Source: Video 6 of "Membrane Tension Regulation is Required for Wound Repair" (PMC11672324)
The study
The authors wound the plasma membrane of single cultured primary human umbilical vein endothelial cells (HUVEC) with a two-photon laser, film the response, and test how membrane trafficking and membrane tension take part in repair.

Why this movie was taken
It follows two trafficking markers together in one otherwise untreated wounded cell. Red is TfR-pHuji, transferrin receptor carrying a pH-sensitive fluorophore that brightens when early endosomes fuse with the plasma membrane. Green is Dynamin-2-EGFP, a protein of late clathrin-mediated endocytosis (vesicle fission), which also forms dynamic puncta in unwounded cells. Single panel, both channels merged. The red triangle marks the laser wound site (a circle of about 2.5 µm²). The authors note that this cell is less flat than other HUVEC. The printed clock runs from -00:02 to 02:32 min, with wounding at 0; 100 frames, about 1.56 s apart judging from the clock. Scale bar probably 10 µm, as in the related figure.

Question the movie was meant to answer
Do the two markers change after a laser wound, and if so when, where in the cell, and how do their positions relate to each other?

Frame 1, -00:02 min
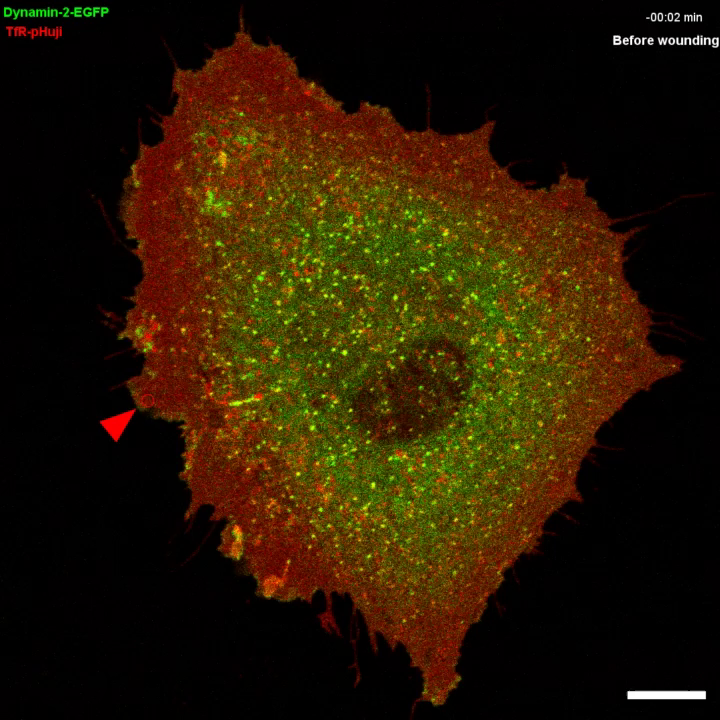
This endothelial cell, still unwounded, is running its ordinary exchange of membrane between surface and endosomes. Transferrin receptor is internalised through clathrin-coated pits and returned by recycling endosomes. Its pHuji tag is dim in acidic endosomes and bright at the neutral cell surface, so the signal filling the thin margin and the fine filopodia or retraction fibres mostly reports receptor on the plasma membrane. Dynamin-2 assembles around the necks of coated pits and cuts vesicles free. Its diffuse pool is strongest in the thicker cell body and weak over the nucleus and margin, as expected for a largely cytosolic protein.

Many dynamin puncta also carry TfR, probably pits holding receptor cargo. Some lie across the nuclear shadow, which suggests that the focal plane includes membrane near the substrate. Both markers also gather in small ruffle-like patches at the edge and along a short streak inward from the target, perhaps a membrane fold or tubule.

The laser will open a hole in the thin margin, where few puncta lie; the small ring there matches the target's size and is probably an overlay. The test is whether injury locally drives endosome fusion, raising TfR-pHuji, and dynamin recruitment, and whether these coincide. One frame cannot show puncta turnover, but neither marker is yet concentrated at the target.

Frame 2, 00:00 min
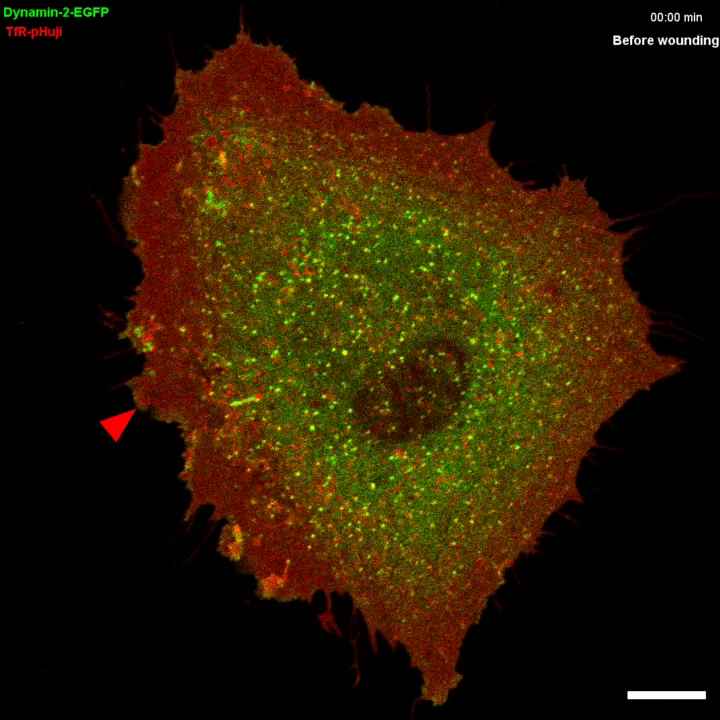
The cell is still in its resting state: the frame is labelled as before wounding, and the margin at the target shows neither a gap nor a local gain of TfR or dynamin-2. Over this single interval of about 1.6 s, most of the brighter dynamin puncta stay in place, many still carrying TfR. That fits membrane-anchored coated pits better than freely moving vesicles. In other cells dynamin builds up at a pit over several seconds or more before fission, so little turnover is expected in this time, and the small differences among faint puncta are no more than noise.

The streak inward from the target also persists, with dynamin along its length and TfR concentrated at its inner end. A stable fold or tubule remains plausible, and since it predates injury it should not be counted as a wound response. The ring at the target has vanished without any change in the membrane around it, supporting the overlay reading.

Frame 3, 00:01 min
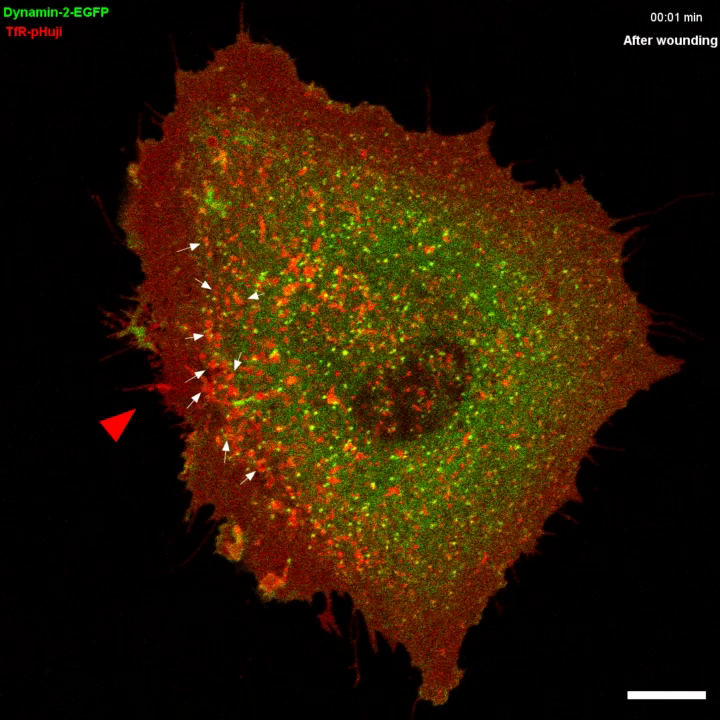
The wounded cell has switched on a fast, large-scale endosomal response: within one frame, many TfR-pHuji spots and short, elongated structures brighten inward of the thin margin. They are densest on the wound-facing side, extend over the nucleus, and are sparse on the far side. Such a gradient fits a signal entering at the wound, probably calcium. The speed suggests receptor already stored in dim, acidic endosomes was exposed to neutral pH, most simply by endosomes fusing with the plasma membrane. Neutralisation inside unfused endosomes would look similar, and the surface signal in the margin has not clearly risen.

Dynamin-2 shows no matching surge. Many of its puncta and the streak persist, and many new TfR structures lack obvious dynamin, so exocytosis appears to lead.

At the target the margin has pulled back a few micrometres, leaving TfR-bearing retraction fibres and a dynamin-rich edge patch behind. Neither marker forms a ring at the hole; the TfR response begins several micrometres inward, where the endosomes probably lie.

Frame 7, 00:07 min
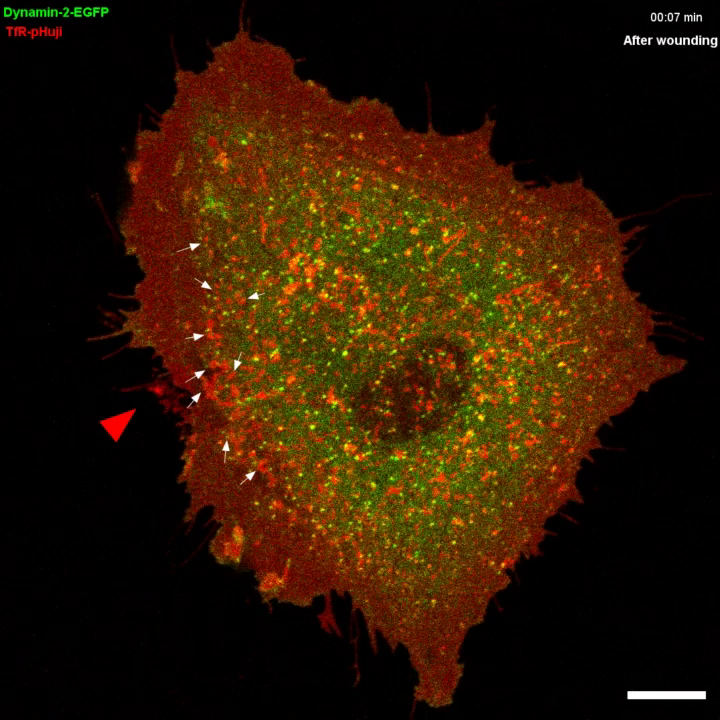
The cell answers the wound with two opposite changes: endosomal TfR lights up across the whole cell, while dynamin-2 is lost beside the injury. By 3 s TfR-pHuji spots and short tubules appear on the far side too, so the earlier wound-side gradient was a signal caught in transit. Crossing the remaining 20-30 µm within about one frame fits a calcium rise, which is not imaged here. In other HUVEC this exocytosis was calcium-triggered and confined to the wound's vicinity (PMC10161044), so the spread here is unusual.

Little more is recruited afterwards, and many structures, including a straight tubule beyond the nucleus, hold their shape for seconds. Similar TfR clusters were quenched by external acid (PMC10161044), so these endosomes are probably open to the surface and have not yet flattened into it.

Within about 8 µm of the retracted margin, dynamin puncta fall by roughly 40% and the diffuse pool by about a fifth, while TfR there stays raised; farther away most puncta remain. The edge patch and the inward streak lose dynamin as well. Coated pits may disassemble or cytosol may leak out; suppression of endocytosis after focal injury is known in other cells (PMC10667805). No dynamin ring borders the hole.

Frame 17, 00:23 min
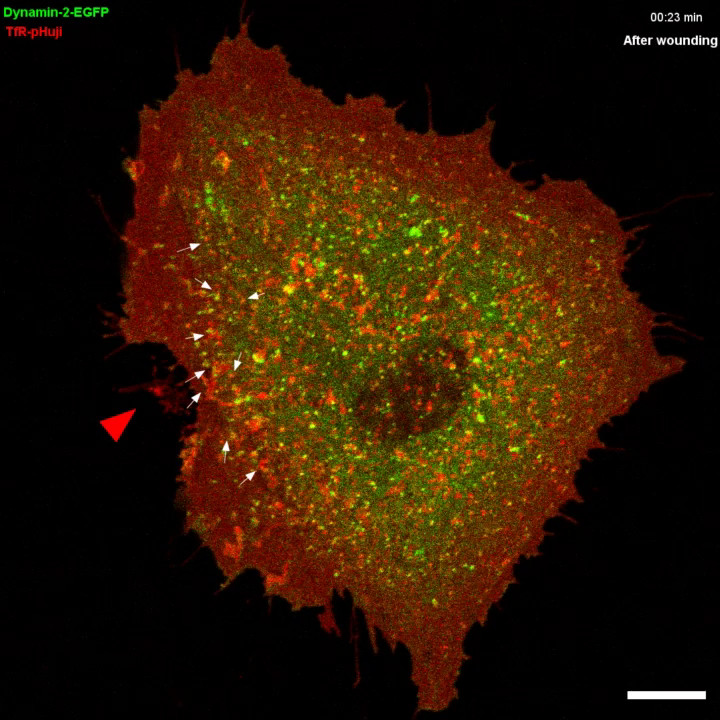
The cell now enters a slower phase in which dynamin-2 begins to return to the wounded side and re-engages TfR membrane. From about 15 s, dynamin puncta become more conspicuous inward of the retracted margin, several on or beside arrowed TfR structures. Between 8 and 16 µm from it they are nearly back to their number before injury; in the closest band they are still fewer. Much of this is therefore recovery of lost coated pits rather than a surge above baseline. Compensatory retrieval of newly exposed membrane is a possible added cause, but scission is not resolved.

Far from the wound, larger dynamin patches appear from about 10 s and are most numerous near 17 s, so a second recruitment is not tied to the injury site. Actin-linked assembly or clustered pits could explain it.

Many TfR spots, especially on the far side, have dimmed, probably through receptor dispersal or re-acidification, with bleaching a possible contributor. The inward streak carries dynamin again, so its loss was temporary.

The edge beside the wound retracts slightly further, deepening the notch and leaving TfR-bearing remnants, while the margin spreads modestly elsewhere on that side. No dynamin ring borders the hole.

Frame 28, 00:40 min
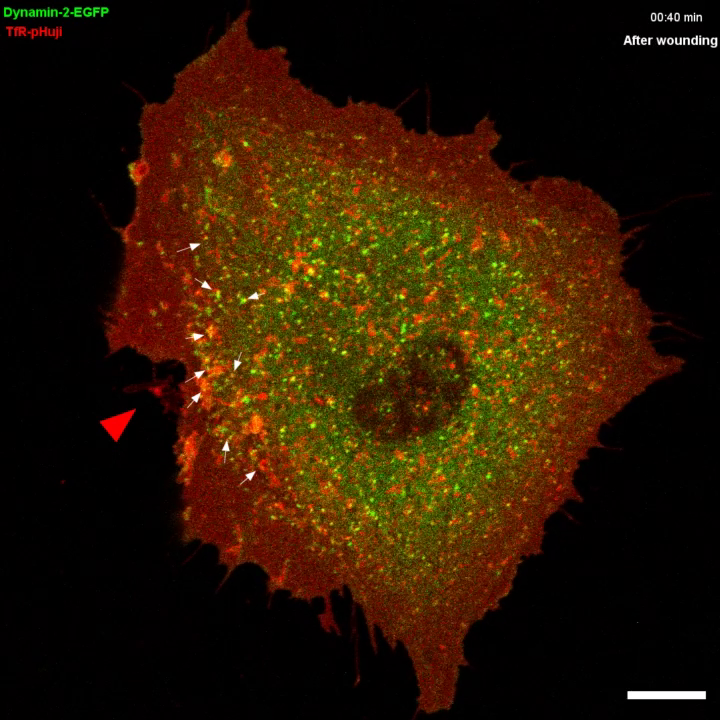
The TfR response is now becoming wound-biased: receptor-bearing structures keep fading over the far side and nucleus, and the straight tubule breaks up, while those just inward of the notch gain signal and gather into a denser band. A rounded TfR-rich body also enlarges there, perhaps from clustered or fused endosomes. Bleaching alone would not spare one side, so distant receptor is probably dispersing or being re-acidified, while fusion continues, or open endosomes collect, near the injury.

Dynamin-2 puncta beside the wound have returned to about the number present before injury. Roughly half lie on TfR structures and about a quarter lie just beside them, much as before wounding and far more than chance would give. That fits pits re-forming on receptor-bearing membrane, without showing a new kind of association. The larger distant patches fade, so that recruitment was transient. The inward streak's dynamin breaks into puncta, but its TfR-bearing line remains, so a coat left a membrane that persists.

The margins flanking the notch now creep outward, narrowing it, although the edge farther along below it retracts between fibres. This is early spreading and does not show that the membrane has resealed; still no dynamin ring forms.

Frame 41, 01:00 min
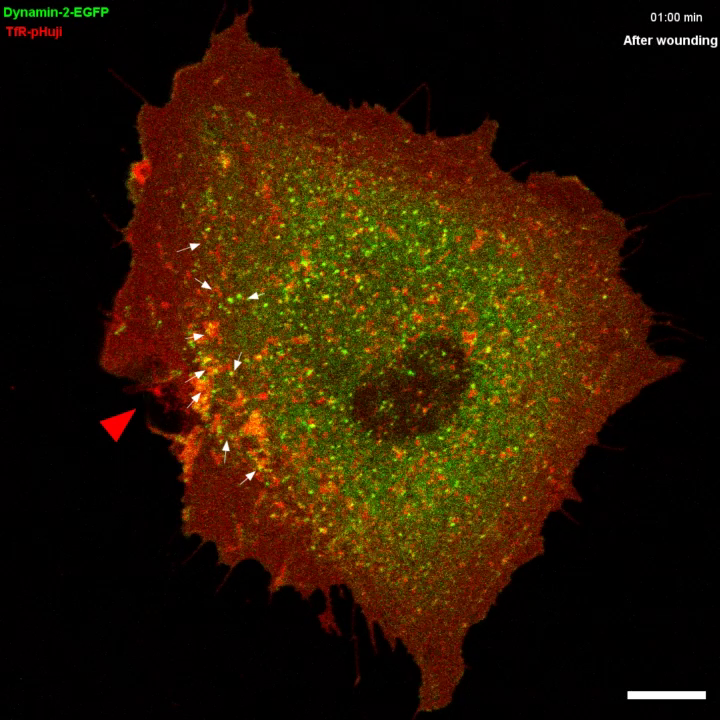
The cell is now concentrating both markers beside the injury. In the band just inward of the notch, TfR-bearing structures merge into larger clusters, and the rounded body noted earlier becomes a broad, irregular aggregate. Dynamin-2 accumulates over the same clusters: in the strip closest to the notch its signal rises by about half over the interval, more steeply than TfR does. The share of individual dynamin puncta lying on TfR stays near one half, so the change is a denser joint accumulation and not a switch from adjacent to overlapping. Retrieval or scission acting on exposed endosomal membrane could produce it; so could a thicker, more crowded cell body drawn up behind the notch.

Elsewhere TfR keeps thinning out, including a bright group deeper in the cell body, whereas dynamin puncta persist and turn over; a short row forms near one arrow. Dynamin has therefore not been drained from the rest of the cell.

The flank above the notch spreads over its mouth as a dim sheet, and a thin process reaches out from the lower flank by the end, though the open area has hardly shrunk. This is probably actin-driven protrusion, using retraction fibres as tracks. It restores cell area and need not be the step that seals the membrane.

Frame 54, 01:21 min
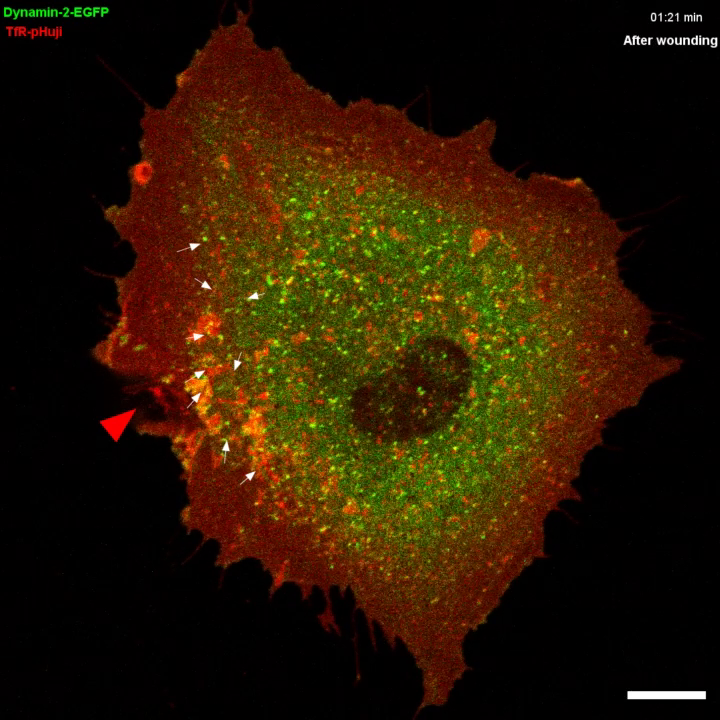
The cell is now consolidating its response: wound-side endosomal membrane stays clustered while the margin covers more of the gap. TfR-rich aggregates just inward of the notch persist and the broad one enlarges, and dynamin-2 in the strip nearest the injury reaches its highest level. If dynamin is retrieving this membrane, it is doing so slowly. The clusters could equally be compound endosomes still connected to the surface.

Individual dynamin puncta keep turning over. The short arrowed row disappears within about 10 s, while a punctum at the uppermost arrow appears at about 01:03 and is still there nearly 20 s later, so assemblies in one small region differ in lifetime. TfR also compacts into a rounded patch on the far side of the cell, beyond the nucleus, so clustering is strongest beside the wound but not exclusive to it.

The lower flank's thin process broadens into a dim sheet around the remaining gap, and the margin above pushes out new points, some edged with dynamin, probably by actin-driven protrusion. About a third of the area still open at the start of this interval is covered by its end. Small dark areas remain among TfR-bearing remnants, and no dynamin ring surrounds them.

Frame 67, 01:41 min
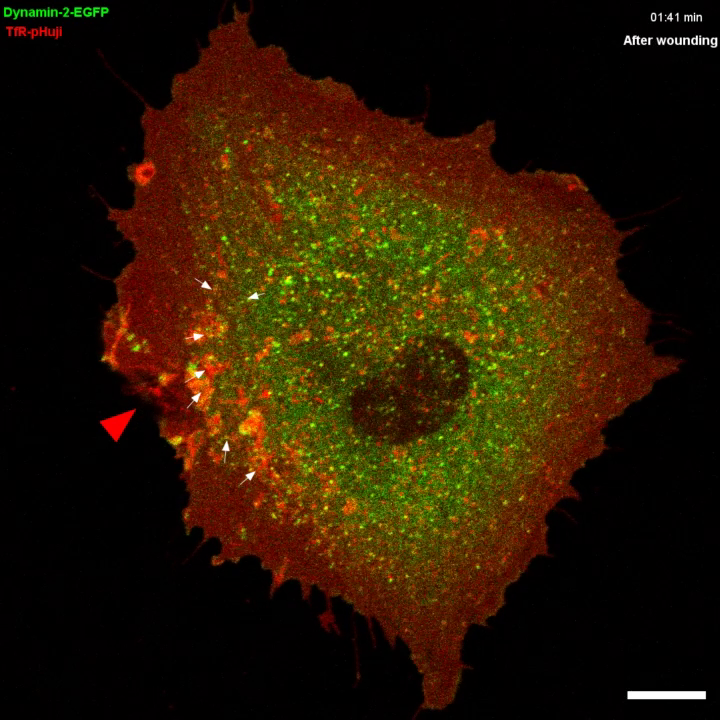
The cell is now remodelling the endosomal membrane beside the wound without removing it, while the margin comes closest to covering the gap. The uppermost TfR aggregate inward of the notch loosens into smaller pieces, with dynamin-2 puncta in and beside it from about 01:27, but its total TfR does not fall; it spreads over a slightly larger area. Farther along the band, another aggregate compacts and gains dynamin. In the strip closest to the notch, by contrast, dynamin starts to decline while TfR stays. Dynamin may be reshaping or tubulating these membranes, but net retrieval is not seen. The TfR patch beyond the nucleus loosens too, so rearrangement is not limited to the wound.

The dynamin punctum at the uppermost arrow fades from about 01:32, roughly 30 s after it appeared. In clathrin-mediated uptake other proteins assemble over 20-30 s before scission (PMC3323523), so this could be one pit or repeated use of one site.

At the wound, the lower flank's projecting sheet pulls back and leaves a dynamin-rich point, while membrane fills in among the remnants. The upper flank's tip withdraws behind a TfR-bright ridge, probably a ruffle folding membrane together. Only about 7 µm² of the lost margin stays uncovered, but resealing still cannot be judged.

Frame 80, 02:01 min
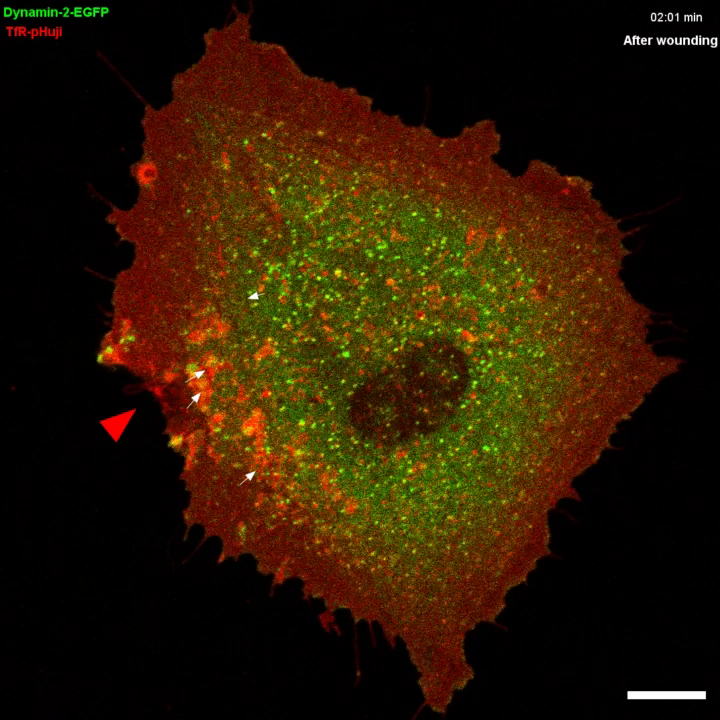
The cell is now holding its repair membrane in place rather than clearing it. TfR-rich aggregates persist just inward of the notch, and the uppermost one regains brightness and covers slightly more area. Dynamin-2 keeps weakening in the strip closest to the notch, a decline already under way before this interval, and also in the larger aggregate farther along, while TfR stays. Dynamin loss without TfR loss argues against efficient retrieval by fission: this membrane is probably still open to the surface, or sits in compartments not yet re-acidified. Small dynamin puncta continue throughout the cell body, so the basal endocytic machinery remains assembled.

At the upper flank, the TfR-bright ridge collapses into a shorter, thicker fold and dynamin gathers near its tip, probably with actin-rich ruffling membrane; a dynamin-rich point also persists on the lower flank. Both flanks of the notch thus carry dynamin away from the endosomal clusters, which suggests a role in edge remodelling.

The margin between the flanks draws back, so part of the area covered earlier opens again, from about 7 to 11 µm². Spreading over the wound is therefore reversible. Distant margins protrude modestly. Still no dynamin ring forms.

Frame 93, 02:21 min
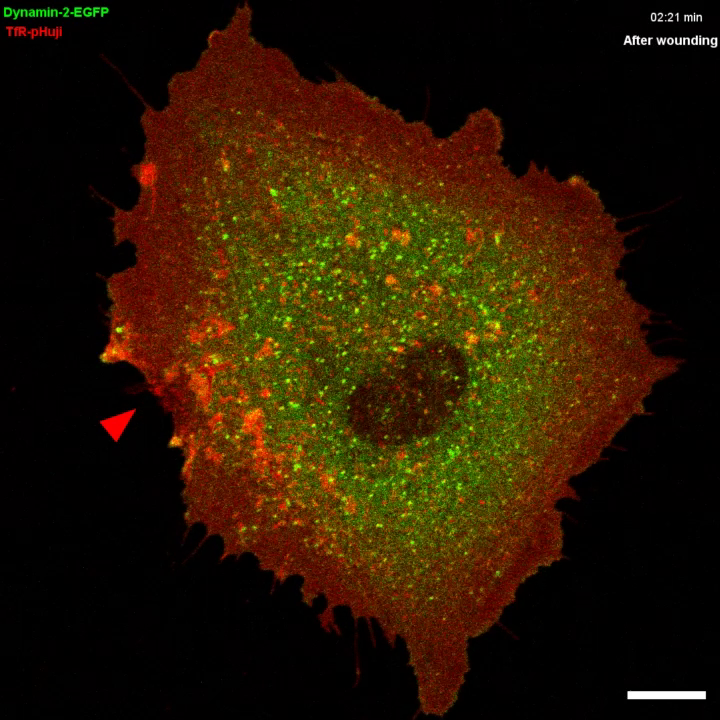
The cell is in a slow late phase: wound-side endosomal membrane remains exposed while dynamin-2 keeps working elsewhere. TfR-rich clusters inward of the notch change shape and dim only slightly, and dynamin enrichment on them stays weak. Their persistence strengthens the case for compartments that remain open or have not re-acidified, although receptor held in membrane folds could look similar. The ruffled upper flank loses both TfR and dynamin as its fold shrinks, so local remodelling is probably subsiding.

Well away from the wound, below the nucleus, dynamin gathers into a short row from about 02:12 that shortens into a compact group by 02:21, with little TfR. It may mark clustered pits or a tubule, and its distance argues against a direct role at the hole. On the far side, dynamin builds up on a small V-shaped TfR structure from about 02:05 and stays as a short bar. There the receptor-bearing membrane clearly precedes dynamin, the order expected if dynamin coats an existing tubule.

Distant margins protrude slightly, while the notch widens a little further and no dynamin ring forms. Whether the membrane is sealed remains unknown without a dye-entry readout.

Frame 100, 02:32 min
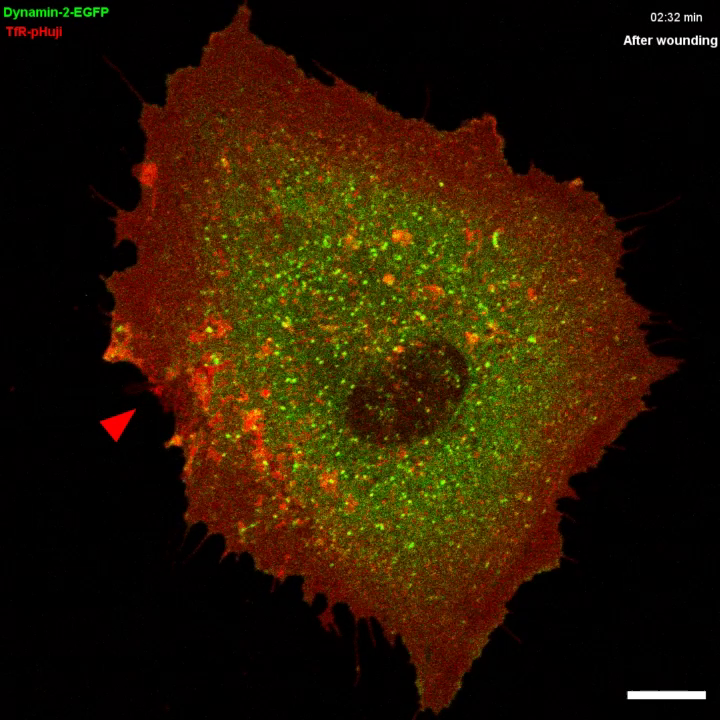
The cell ends the movie in the same slow state, with receptor-bearing membrane still clustered inward of the notch and dynamin-2 turning over across the cell body. The clusters change shape but do not clear. A few bright dynamin puncta sit on them, including in the uppermost cluster and in the rounded one farthest along the band, so contact continues as discrete spots although general enrichment is low.

The compact dynamin group below the nucleus disperses by about 02:29, after roughly 15 s, so it was a transient assembly. On the far side, the dynamin bar on the V-shaped TfR structure lengthens into a short curved streak that remains to the end, with TfR visible at its tip. It is probably a dynamin-coated tubule, and after more than 20 s it has not pinched off visibly.

The notch barely changes and part of the lost margin stays open. Overall, TfR brightens within seconds, dynamin near the wound first falls and then recovers over about half a minute, and both accumulate inward of the notch before dynamin declines, without a ring at the hole. The order fits exocytosis followed by renewed endocytosis, but neither scission nor sealing is shown.

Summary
Endothelial cells constantly exchange membrane between surface and endosomes: transferrin receptor (TfR) enters through coated pits, dynamin-2 helps cut vesicles free, and recycling returns receptor. Before wounding, over half of the dynamin puncta lie on TfR. By 00:01, TfR-pHuji spots and tubules brighten inward of the wound, and by 00:03 across the cell. In other HUVEC this is calcium-triggered early-endosome fusion with the plasma membrane (PMC10161044); calcium is not imaged here. At the same time, dynamin puncta within about 8 µm of the retracted margin fall by roughly 40%. They start to return from about 00:15 and regain their earlier number by about 00:30, while larger dynamin patches come and go elsewhere. Distant TfR fades, but wound-side TfR gathers into aggregates that last to the end. Dynamin accumulates with them until about 01:20, then declines while TfR stays, so retrieval by fission appears incomplete. The margin retracts until about 00:23, covers most of the gap by 01:41, then partly opens it again. Coverage restores cell area but does not show that the membrane has sealed.

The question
Both markers change, in sequence. TfR rises within seconds (00:01 to 00:03), cell-wide but starting on the wound-facing side, then becomes concentrated several micrometres inward of the hole. Dynamin-2 first falls near the wound, then recovers from 00:15 to about 00:30 and accumulates in the TfR-rich band until about 01:20. Around half of the near-wound puncta lie on TfR structures through most of the movie, far above chance and similar to before wounding; what changes is how much dynamin the clusters hold, which falls late. Neither marker forms a ring at the hole. The movie answers timing and location clearly, but their relationship only partly: association predates injury, merged clusters are unresolved, this is one thicker cell, and scission and sealing are not shown directly.

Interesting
1. Dynamin puncta are lost beside the wound while endosomal TfR appears. The loss is clear, and near-wound puncta of dynamin, or of the pit protein amphiphysin, also fall early in two other wounded cells of this study. Its cause is open: pit disassembly, cytosol leakage or tension. Focal injury suppresses endocytosis in other cells (PMC10667805). Imaging clathrin with a cytosolic volume marker would separate these.

2. Wound-side TfR clusters last over two minutes, while their dynamin declines after about 01:20. Early TfR clusters were quenched by external acid in other HUVEC (PMC10161044); whether the late ones remain open is unknown. An acid pulse at two minutes, with and without acute dynamin inhibition, would tell.

3. The margin beside the notch protrudes and ruffles from about 00:40, with dynamin-rich points on both flanks, then draws back after 01:41. Exposed endosomal membrane may lower tension and permit spreading. The protrusion is clear, the link speculative. A tension probe, an actin marker and blocked endosome fusion, combined with dye entry, could separate spreading from sealing.

